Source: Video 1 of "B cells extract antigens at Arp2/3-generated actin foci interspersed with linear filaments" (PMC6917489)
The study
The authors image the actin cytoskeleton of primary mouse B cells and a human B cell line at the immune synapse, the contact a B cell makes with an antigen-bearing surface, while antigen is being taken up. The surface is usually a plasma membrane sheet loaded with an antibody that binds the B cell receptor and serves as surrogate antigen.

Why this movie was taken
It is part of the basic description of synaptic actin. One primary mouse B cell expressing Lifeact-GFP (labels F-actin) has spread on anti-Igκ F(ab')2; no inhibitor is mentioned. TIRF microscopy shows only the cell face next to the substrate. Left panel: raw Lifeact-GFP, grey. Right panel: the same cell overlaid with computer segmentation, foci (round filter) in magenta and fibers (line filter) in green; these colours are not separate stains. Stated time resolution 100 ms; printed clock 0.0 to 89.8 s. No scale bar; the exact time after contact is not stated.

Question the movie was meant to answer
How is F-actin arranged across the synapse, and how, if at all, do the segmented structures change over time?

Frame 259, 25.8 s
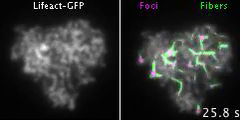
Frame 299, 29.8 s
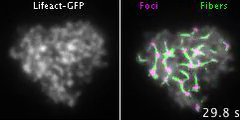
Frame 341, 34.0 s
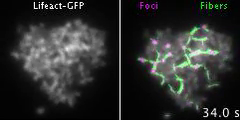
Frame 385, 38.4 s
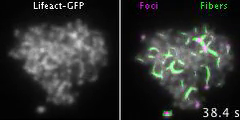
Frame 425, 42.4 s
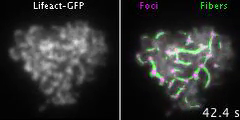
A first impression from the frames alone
The interior flare site is occupied again late in the movie, without a bright flare. Seen: besides the flares at 25.6-30.8 and 48.4 s, a focus lies at nearly the same interior point at 41.0 s and in every contact-sheet sample from 76.8 to 88.2 s (76.8, 79.6, 82.0, 84.6, 87.2, 88.2 s). It stays modest in raw Lifeact-GFP and its arms change. The notes do not connect this late focus with the flare site. If continuous, it would far outlast the typical focus of about a second. Inference: one interior site may alternate between a quiet, long-lived state and bursts of F-actin accumulation, as a lasting antigen or nucleator cluster with variable activity might. Repeated chance foci remain possible because only sparse frames were compared here.

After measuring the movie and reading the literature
Actin spots return to preferred synapse sites
In one B cell, short-lived actin spots occupied one interior point for about 60% of a 90-second movie, more than randomly placed spots would, and a general tendency to refill recently used places was seen in that cell and in 16 of 20 other cells, for a cause not yet tested.

When a B cell settles on antigen, small actin spots flicker across the contact. The first reader suspected that one interior point, which flares at about 26-31 and 48 s, is occupied again late without a flare. Nothing in this movie can test why: antigen, receptor and nucleators were not imaged. The occupancy itself is confirmed.

In 6 of 9 chosen frames the brightest raw point lies within about 1 px of (43,48). From 76 to 89 s a raw focus lies within 4 px in every frame, as one 15.4 s track or three abutting ones. The magenta mask flickers but follows it for 9.8-15 s. It is dimmer than the flares and 2-3 px to their left. Such a lifetime is rare but not unique (12-21 of about 250 tracks last 10 s or more), and the paper's lifetime plot has such a tail.

Local contrast falls low at 5-20 and 55-65 s, though not to nothing, and a focus drifts in at about 70 s. One weakening object therefore cannot be separated from repeated assembly. Occupancy of 0.61 still exceeds the maximum in all 100 shuffles of whole tracks (0.50; 0.54 with looser linking). The shuffle ignores uneven focus density. A left-edge spot is more occupied still.

The site looks like an extreme of a general tendency. In this cell, places empty for at least 5 s after losing a focus are refilled 1.44 times as often as empty neighbours, also without the two strongest sites. The same holds in 16 of 20 other cells; one CK666, one DMSO and two blebbistatin cells fail. Pattern memory in video 2 is weak.

The antigen-cluster cause is weakened, not excluded. All 6 cells on anti-MHC I or II refill sites. In the one video 2 cell, actin memory hardly depends on antigen at 5-10 min, but does partly at 10-15 min. Two of 3 CK666 cells still refill, so a need for Arp2/3 is not supported. I favour a slow local condition of the contact at about 50%; this is inference.

The paper calls foci stochastic and transient; I found no account of re-used positions in the text read, Figure 1 or its supplement. Figures 2-6 were not opened. The nearest opened paper shows longer-lived actin patches with antigen, but not return after loss. A decisive test would image actin with contact height, integrin and antigen.

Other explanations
1. Lasting BCR-antigen cluster with variable activity (first reader), about 0.12. The needed test, antigen in the same cell, does not exist. For: in video 2 antigen is far longer-lived than actin (r 0.87 against 0.09 at 30 s); actin-antigen r 0.10 (5-10 min) and 0.26 (10-15 min), shifted controls -0.11 to +0.04; at 10-15 min regressing out antigen lowers actin memory from 0.124 to 0.079 at 30 s, and persistent antigen spots have more actin (z 0.40) with slightly more variation (SD 0.98 against 0.91). Against: 6 of 6 cells on anti-MHC I or II also refill (ratios 2.1-3.5, anti-Ig in the same movie 2.3-3.3); at 5-10 min regression does almost nothing (0.079 to 0.075), and antigen spots have no excess actin (z 0.08) and less variation (SD 0.83 against 0.93).
2. Lasting Arp2/3 nucleator cluster, about 0.10. 2 of 3 CK666 cells refill (1.8 and 2.4), the third is inconclusive (2.0 [0.93-4.5]). This weakens but does not exclude it: CK666 signal is largely fibres and block may be incomplete.
3. Chance convergence of independent foci, about 0.13. For: drift-in at 70 s, positions differing by 1-3 px. Against: a check, which compares with the maximum anywhere and so allows for choosing the site.
4. Fixed optical or display artefact, about 0.05. Against: contrast at the site falls twice to 4-7. Cell mean falls only from 108 to 91.
5. One object that never leaves but weakens or sinks out of the TIRF field, about 0.10. For: residual contrast in the quiet intervals. Not separable here.

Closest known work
Nearest opened: PMC6599028 (passages). B cells on antigen gels form protrusive actin patches at the synapse centre, tracked, and antigen lengthens their lifetime. Same: locally stabilised actin spots. Left as new: return to the same point after loss, and its presence in 6 of 6 cells on non-antigen substrates.
PMC6917489 (source, opened in part): same foci, lifetimes, transient antigen overlap; no re-use of position found.
PMC4355629 (passages): T cell WASP-dependent foci polymerise at receptor microclusters; supports the receptor-cluster rival; no repeat events in the passages read.
PMC10715734 (passages): B cell inner foci that move centripetally, i.e. mobile.
Search openings only, not opened: PMC5511353 and PMC2731173 (clathrin plaques; long-lived actin-linked sites), PMC10202956 (podosome oscillation).

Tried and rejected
Overlay map with a horizontal shift only, corrected in a check. Block-shift null can push foci out of the cell and lower the null; replaced by whole-track shuffling, still uniform in space. Edge-matched controls (17 of 18 other cells positive, one MHC II cell not) can be fooled by large-scale brightness; replaced by local normalisation and neighbouring controls (16 of 20). The two strongest sites do not carry the effect. Antigen regression in video 2: little effect early, some late. Fixed pattern, saturation, bleaching, repeated frames: not the cause. Pixel-events are not independent, so intervals are approximate; one blebbistatin interval (1.02-3.12) does not contain its own estimate (0.89) and was counted as failing. Blebbistatin gives 1 of 3, too few to infer a role for myosin. Not done: density-weighted shuffle, photobleach-corrected thresholds, testing more cells on antigen with an antigen channel.

